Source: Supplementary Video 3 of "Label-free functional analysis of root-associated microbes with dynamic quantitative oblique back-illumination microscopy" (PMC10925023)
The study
The authors use label-free quantitative phase imaging (qOBM) and its dynamic version (DqOBM) to study nitrogen-fixing bacteria in culture and in Arabidopsis thaliana primary roots.

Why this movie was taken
It is the time-lapse behind one root cap image (Fig. 6L), from a wild-type (Columbia) seedling inoculated with Rahnella aquatilis; the uncut root was imaged 7 days after inoculation. No fluorescent marker is used. Right: qOBM phase images, one optical section; contrast reports refractive index (dry mass). Left: the DqOBM colour map of the same field, computed from the whole recording, so it should not be read as a change over time; blue is low and red is high phase fluctuation (labelled Low/High Activity), whatever its cause. Recordings were 600 images at 8 Hz (75 s); the paper gives 30 fps for the video, but the file holds only about 289 distinct frames, so real time per frame is unsure. Scale bar stated as 100 µm, which looks large for these cells; treat with caution.

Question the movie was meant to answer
Is there movement in the inoculated root cap, and if so, where and of what kind?

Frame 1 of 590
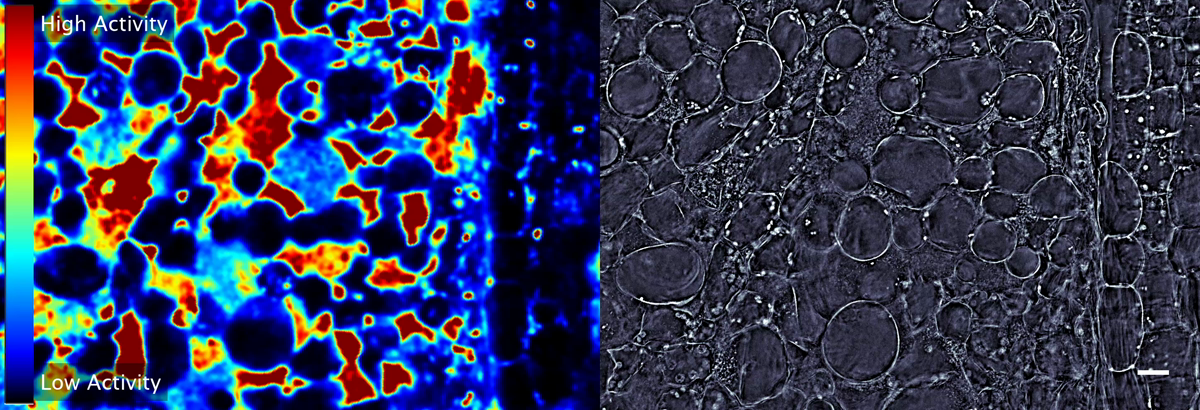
The root cap shields the root tip, secretes mucilage and loosens its outer cells, so it offers soil bacteria both food and shelter. Rahnella aquatilis, a nitrogen-fixing rod known from other work to swim with flagella, was given to this seedling, and the recording asks whether anything moves in the cap, and where.

The cap cells here are rounded and loosely packed, probably because their adhesion has weakened. Their smooth, low-dry-mass interiors are most likely large vacuoles, which would leave a thin rim of cytoplasm holding dense granules, perhaps plastids or other organelles. Alongside lie regular files of box-shaped cells, still joined wall to wall.

Between the rounded cells, irregular pockets are packed with fine grains, with coarser bodies in some. The fine grains are plausibly bacteria in mucilage, although released cell contents could look similar and nothing here identifies the species. The whole-recording map gives many of these pockets the highest fluctuation, while most vacuole-like interiors and the ordered files stay low.

Activity therefore sits mainly outside the large cells, as bacterial colonisation would predict. One frame cannot separate swimming from Brownian jiggling, drift, or streaming in cytoplasm squeezed between vacuoles; following individual grains must decide that.

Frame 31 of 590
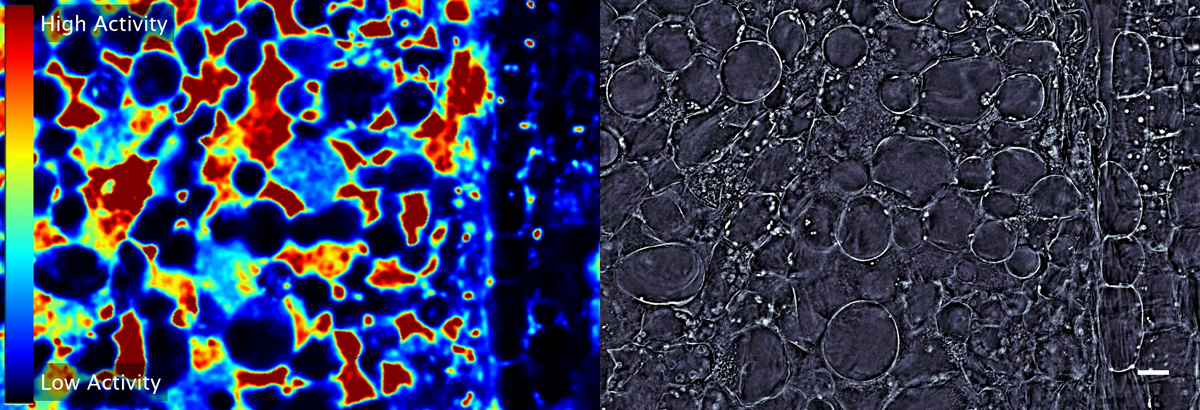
The grains in the pockets jostle in place while the plant cells around them hold still. In the densely packed, straight-walled pocket, most grains can be followed through the interval, and each typically shifts by only about a tenth of its own width. The overall arrangement stays recognisable, and the pocket neither empties nor spreads. Neighbouring walls and vacuole-like outlines keep their positions, so drift of the whole root cannot explain this local motion.

The coarse granules beside the rounded cells stay put, and none travels along a cell edge. That weakens the case for cytoplasmic streaming there: in living tobacco leaf cells, streaming carries organelles at about 0.6–1.5 µm per second (PMC4591342).

Motion this small shows grains that are caged by crowding, a gel or a cytoskeleton. Packed bacteria, cell debris and organelles in dense cytoplasm could all behave this way, and no grain makes a directed run. The pocket has straight, wall-like borders, so it may be the interior of a cap cell, perhaps an emptied one, and not a space between cells.

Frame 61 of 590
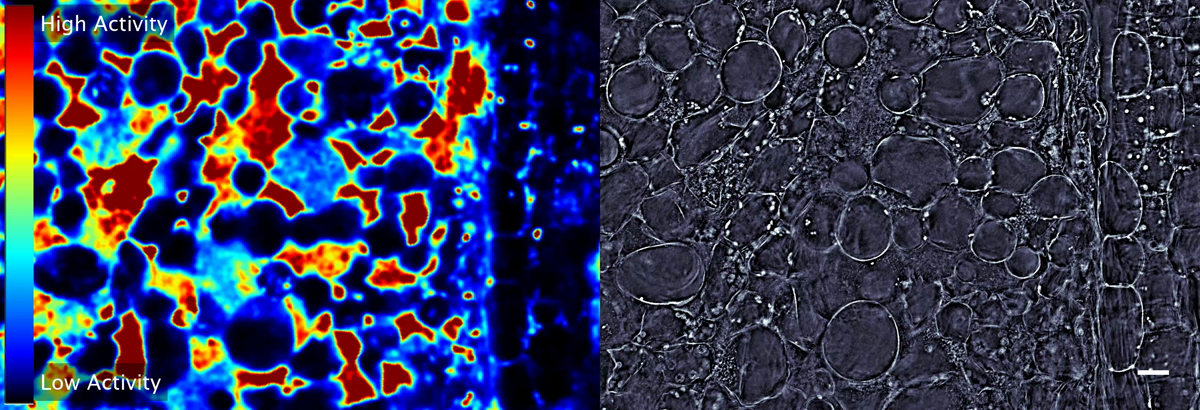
The cap stays in the same state over this interval: its fine grains keep jostling while its cells and coarse granules stay put. In the grainy pocket above the rounded cells, the speckle pattern changes repeatedly, but the grains show no shared direction and the pocket keeps its borders. That argues against flow of mucilage or sap through it, which should carry neighbouring grains the same way.

The dense granules offer a useful contrast. A tight cluster beside one large rounded cell keeps its arrangement throughout, as do the granules on that cell's rim. They are probably plastids or other bodies held in cytoplasm or against a wall, whereas the fine grains must sit in something fluid enough to let them move. Larger bodies also diffuse more slowly, so this difference alone does not show that the grains swim. Bacteria remain plausible, but thermal motion of bacteria or debris still fits.

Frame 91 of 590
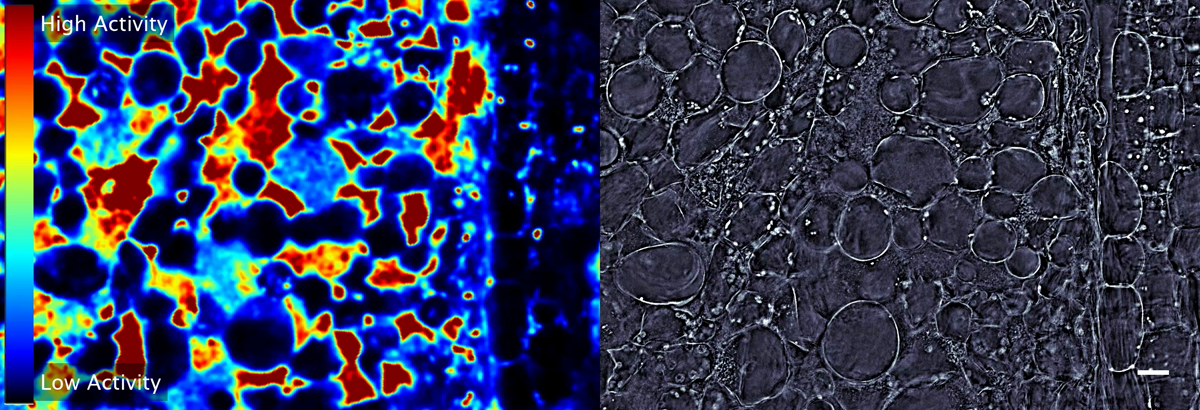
The cap is still in the same state: grains jostle in their pockets while the cells around them hold position, so this is sustained local agitation, with no sign of spreading or invasion.

A small corner pocket, hemmed in by several rounded cells, helps locate the motion. Its grains shift by a fraction of their own width while the curved outlines around it stay fixed. That shape suits a gap between separating cells, the kind of space bacteria could occupy, although cytoplasm squeezed between large vacuoles would look similar. The granule cluster wedged between two rounded cells nearby keeps its form and is probably held in place.

One body behaves differently. In a smooth compartment next to the crumpled strip, a single bright body moves more than half its own width toward the neighbouring rounded cell. It may be an organelle or other particle loose in vacuolar sap, since nothing there cages it as tightly as the packed grains.

The large rounded compartments also differ. One has a faintly speckled interior and intermediate fluctuation on the whole-recording map, while its neighbour stays low and keeps a faint curved band. The speckled one may hold small particles diffusing in its sap, or pick up motion from just outside the focal plane. No swimming run is seen.

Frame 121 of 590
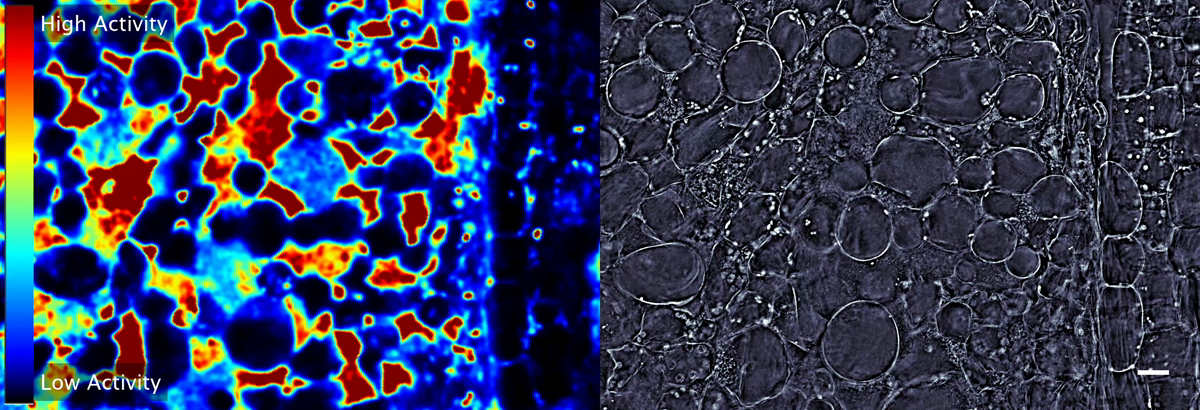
The cap remains in the same steady state: its grains keep jostling within fixed pockets, and no cell shifts, bursts or fills. The straight-walled, densely packed pocket holds grains of mixed size, and these wobble about positions they largely keep. The granules beaded along the neighbouring cell edges do not wobble detectably. Whether a particle moves therefore seems to depend on where it sits as well as on its size: the pocket contents are loose but crowded, while the edge granules are probably held in thin cytoplasm or against a wall.

The mixed sizes are compatible with bacteria clumped or lying at different angles, but also with organelles or with bacteria among debris in a broken cell. Thermal jostling could move any of these, and no grain crosses the pocket on a directed path. The lack of net change suggests ongoing agitation, without measurable colonisation over so short a recording.

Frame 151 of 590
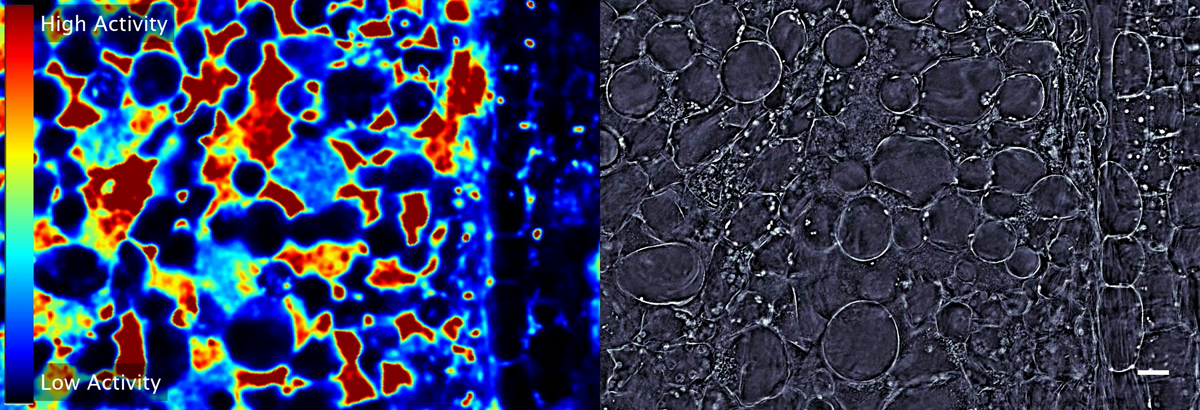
The cap keeps its fine grains jostling in fixed pockets, and over this interval the border with the ordered files shows how sharply that agitation stops. In the wedge between rounded cells close to this border, the grains shift slightly about their places without net flow, while the curved outlines around it stay fixed.

Across the border, the round, dense bodies scattered through the box-shaped cells keep their positions. They are probably plastids or storage bodies, and their stillness shows no detectable streaming there; whether dense cytoplasm holds them or the cells are simply inactive cannot be told. The whole-recording map agrees, staying mostly low in these files.

Between the two tissues, the strip of crumpled, layered lines also holds its shape. It may be compressed walls of collapsed cells, and no grain is seen crossing it. The agitation is therefore confined to the loosened tissue, as bacteria living there would predict, but thermal jostling of cell debris would be confined in the same way.

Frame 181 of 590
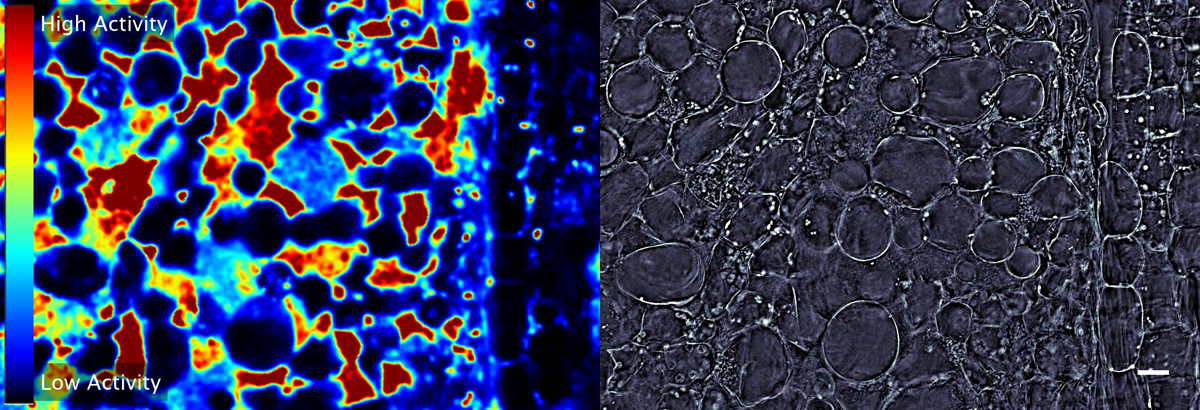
The cap stays in the same steady state: fine grains go on jostling inside fixed pockets, with no surge or pause, while the large cells hold their shapes. In the densely packed pocket and in the smaller one wedged beneath the upper rounded cells, grains wobble by about a tenth of their own width. Neither pocket passes grains visibly to the other. The agitation is therefore local in this section, although one optical section cannot show whether the pockets join above or below it.

The coarse, rounded bodies packed above and beside the large oval cell keep their arrangement. They may be plastids, vesicles or bacterial clumps, and crowding as well as size could restrain them.

Steady, caged jostling is expected of thermal motion in a crowded medium. A packed population of motile bacteria could also look steady, but it would have to be tightly hemmed in, because no grain makes a directed run. A comparison with killed bacteria or an uninoculated root would help to tell them apart.

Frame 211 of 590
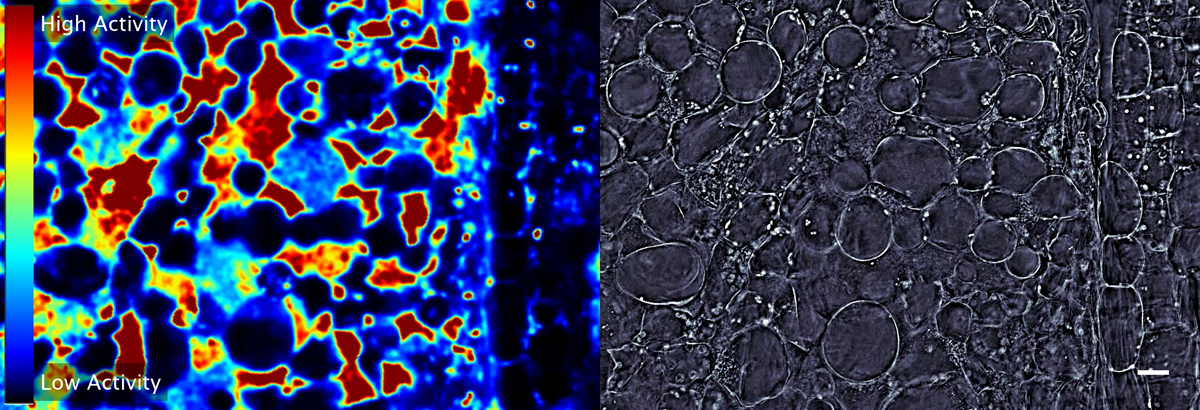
The cap remains in its steady state: fine grains keep jostling in fixed pockets, and no cell moves, bursts or fills. In the small corner pocket among the rounded cells, the grains again shift by only a fraction of their width without drifting one way, yet the whole-recording map puts the heart of this pocket near the top of the scale. A high map value can thus come from dense grains wobbling in place.

The large compartment with a faint curved band makes a useful contrast. The band, perhaps a strand of cytoplasm across the vacuole or a fold just out of focus, keeps its course, and the granule cluster wedged at its edge keeps its form. In living root cells, cytoplasmic strands often shift or carry organelles within seconds, so this stillness hints that streaming is weak or absent here, as in an ageing or damaged cap cell. The interval may be only a few seconds, however, too short to call the cell dead.

Passive jostling needs no living plant cell, so the agitation still fits bacteria, organelles or debris.

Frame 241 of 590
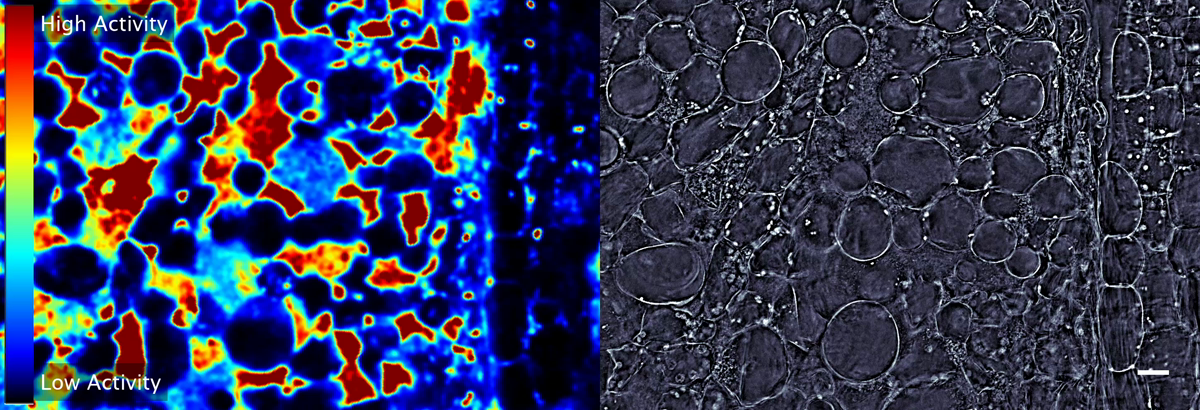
The cap has not visibly changed state: its grains keep jostling in place while the cells around them hold still. Two of its most active pockets, though, behave differently. The broad pocket beneath the upper rounded cells is filled with an even, very fine speckle, whose grains shift about a fifth of their own width over the interval, and many lose their identity. The straight-walled pocket holds coarser, brighter grains, meaning more dry mass per grain. These shift only about half as far and can mostly be followed.

The whole-recording map nevertheless puts both near the top of its scale, because dense grains give a large phase change even when they move little. The fine speckle is probably smaller or less crowded particles in a looser medium, and the coarse grains are more tightly caged. One could hold dispersed bacteria and the other clumps or organelles, but that is a guess.

The tight granule cluster beside the large rounded cell again keeps its arrangement, so it is probably held by cytoplasm or a wall. No grain makes a directed run.

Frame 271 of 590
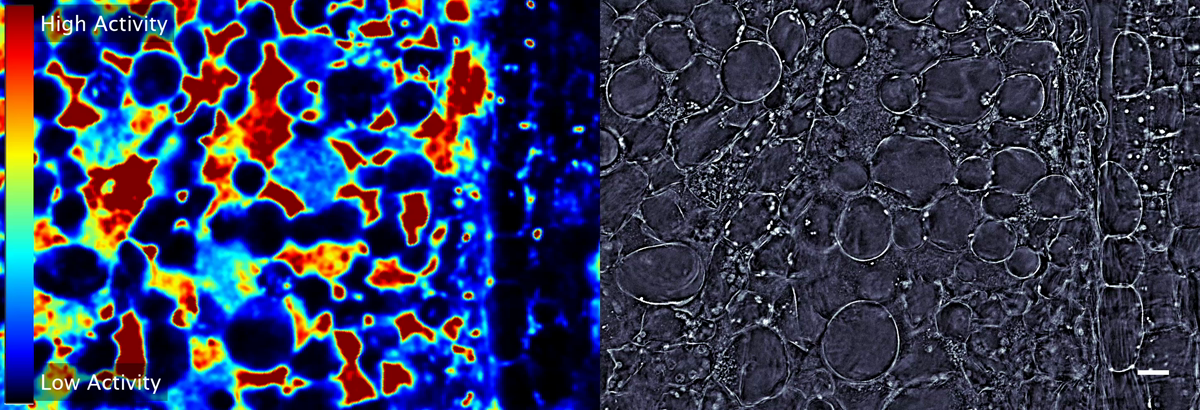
The cap remains in its steady state: in the straight-walled pocket, the grains wobble by about a tenth of their width without leaving their places or crossing its edges, while the neighbouring walls hold still. The motion is therefore caged, as expected of crowded bacteria, of packed organelles or of debris jostled by heat.

A rounded cell nearby offers a comparison. Its tight group of dense bodies keeps the same compact arrangement throughout, and the whole-recording map is low there. These may be starch-bearing plastids, though nothing here identifies them. In living gravity-sensing root cap cells, such plastids diffuse within cages set by the actin network and slip between them (PMC5049384). If these are comparable plastids, they are held more firmly than that, by dense cytoplasm or by each other.

The large oval cell likewise keeps its curved internal lines, with no sign of swelling or collapse. The agitation does not visibly disturb these neighbouring cells, and no grain makes a directed run that would show swimming.

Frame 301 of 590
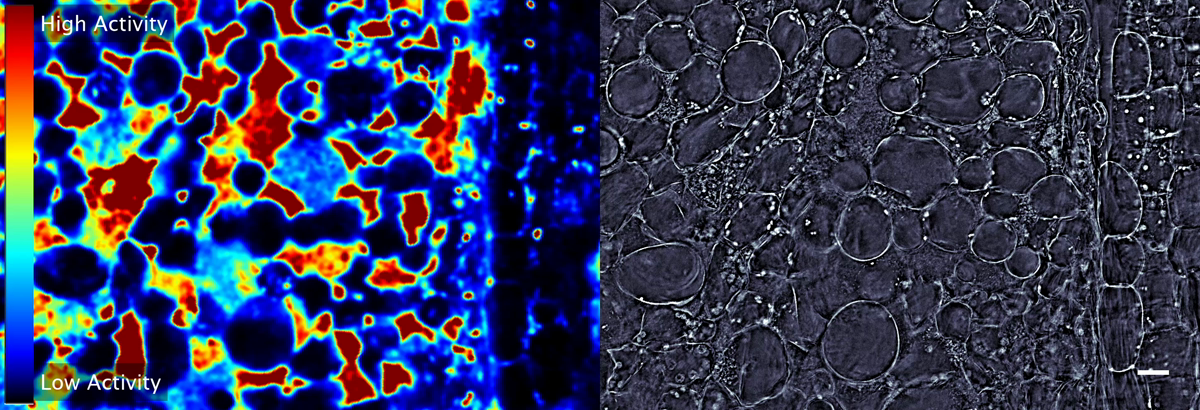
The cap stays in its steady state, and its agitation continues right up to the border with the ordered files. A narrow pocket beside the crumpled strip is one of the most changeable places in the tissue, and the whole-recording map is high there. Near its top, a body made of two short dense bars keeps its form but turns by roughly 15 degrees. A particle that turns without travelling is loose yet hemmed in; it could be a pair of bacteria, a plastid or a fragment of a cell.

The folded lines of the strip hold their course alongside, and no grain is seen passing through them. If these are collapsed walls, they could form a physical barrier, but the files beyond may simply lack loose particles or fluid space in which to move.

In the corner pocket among the rounded cells, the grains again shift slightly without net flow, while the small dense bodies on the neighbouring cells' rims keep their positions. Those bodies are probably anchored in thin cytoplasm or against the wall, with no detectable streaming. Bacteria, organelles and thermally jostled debris all still fit.

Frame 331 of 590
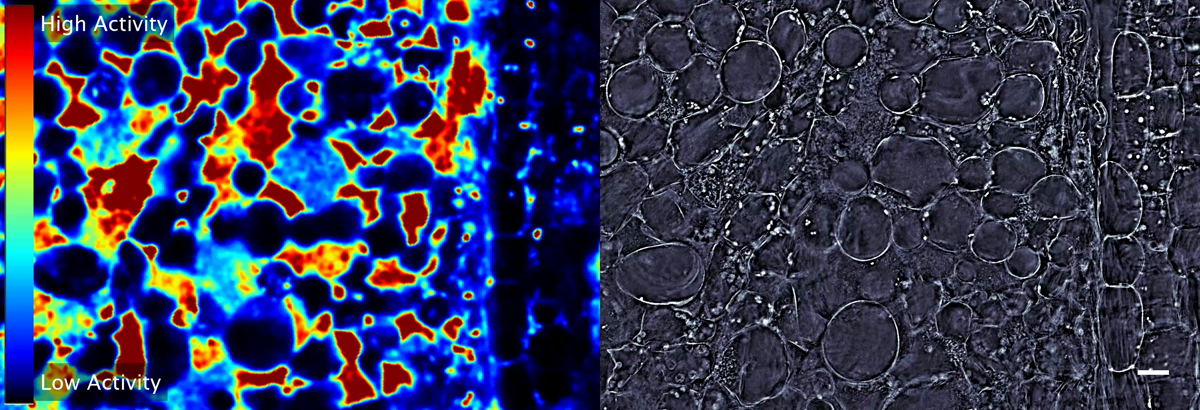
The cap remains in its steady state: grains keep jostling inside their pockets, while the rounded cells, the edge granules and the crumpled strip hold position. The wedge between the rounded cells shows this again: its coarse, bright grains wobble about a tenth of their width and keep their overall arrangement.

A broader area below those cells carries a much fainter, finer speckle that turns over faster. Its specks shift a quarter of their width or more over the interval, and more than half can no longer be recognised at the end. The whole-recording map nevertheless puts it somewhat below the wedge. Phase fluctuation grows with the dry mass of the moving particles as well as with their movement, so dense, slow grains outrank faint, faster ones. The wedge may hold crowded bacteria or organelles, and the broader area more dilute particles in a looser fluid, or slightly out-of-focus material. Ranking pockets by the map is therefore not ranking them by bacterial vigour, and no grain makes a directed run.

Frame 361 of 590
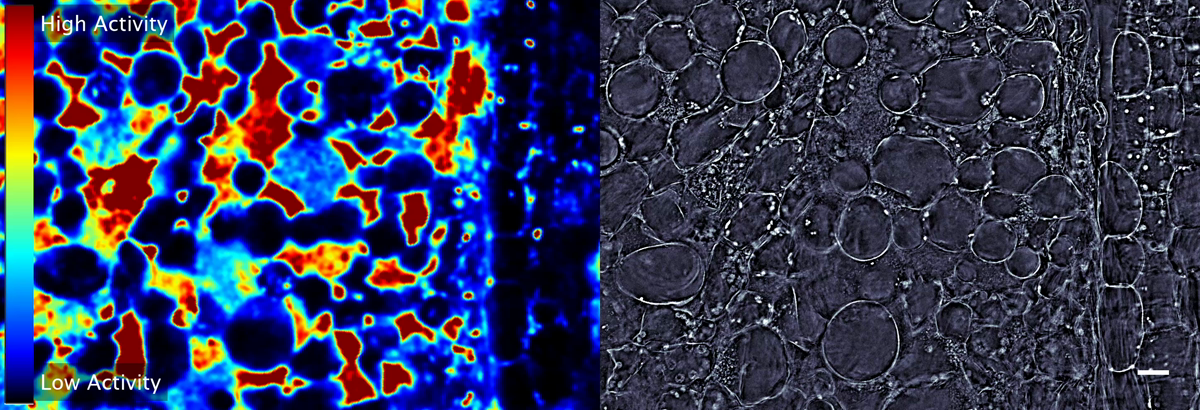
The cap stays in its steady state: grains in the corner pocket among the rounded cells keep jostling about their places, without net flow, while the curved outlines enclosing them hold still. The large compartment's faint band and the granule cluster at its edge also keep their form, so streaming there remains undetectable.

The rounded outlines are informative in their own right. They differ widely in size, yet none visibly ripples or bulges, even where it borders agitated grains. A slack membrane would be expected to undulate, so these boundaries are probably walls or membranes stretched taut around vacuoles or swollen protoplasts. Some of the smaller ones may therefore be vacuoles rather than whole cells, and the corner pocket could be cytoplasm between them instead of a gap between cells. Dense cytoplasm would also explain why its grains stay caged. That leaves organelles or debris as possible sources of its motion, alongside bacteria. No grain makes a directed run to decide between them.

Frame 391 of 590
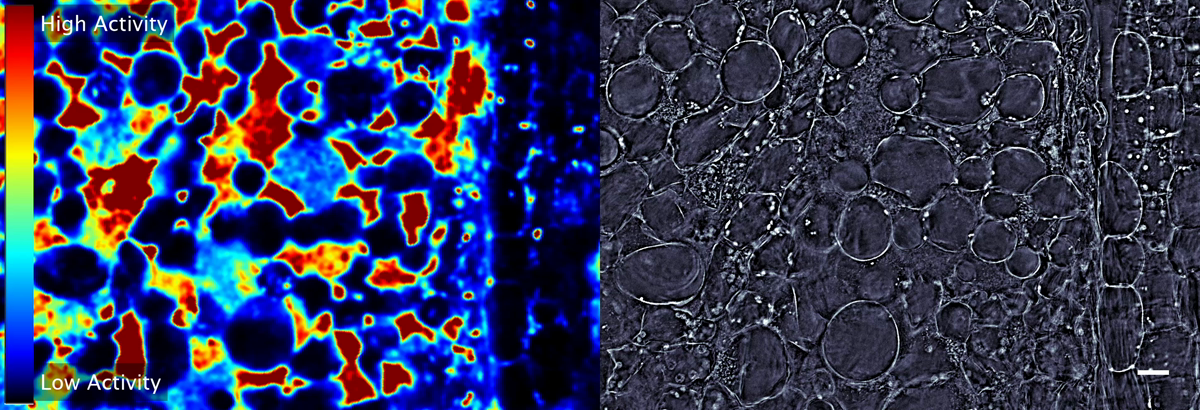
The cap stays in its steady state: grains keep jostling in the corner pocket and in the pocket beside the crumpled strip, while the rounded outlines, the wedged granule cluster and the large compartment's faint band hold still.

The pace of this jostling matters for the main question. In the corner pocket the grains look almost the same in closely spaced views, and small shifts add up as the interval goes on, yet most grains can still be matched at its end. If successive images are those of the 8 Hz recording, this covers about four seconds. The grains therefore creep and wobble slowly, as particles do in a crowded or gel-like medium, and do not lose their pattern as free particles in water would.

Because grains can be matched, the absence of directed runs carries weight: free swimming, which would carry a bacterium many lengths in this time, is not seen in these pockets. Bacteria packed too tightly to swim, organelles in dense cytoplasm, and debris jostled by heat all remain possible.

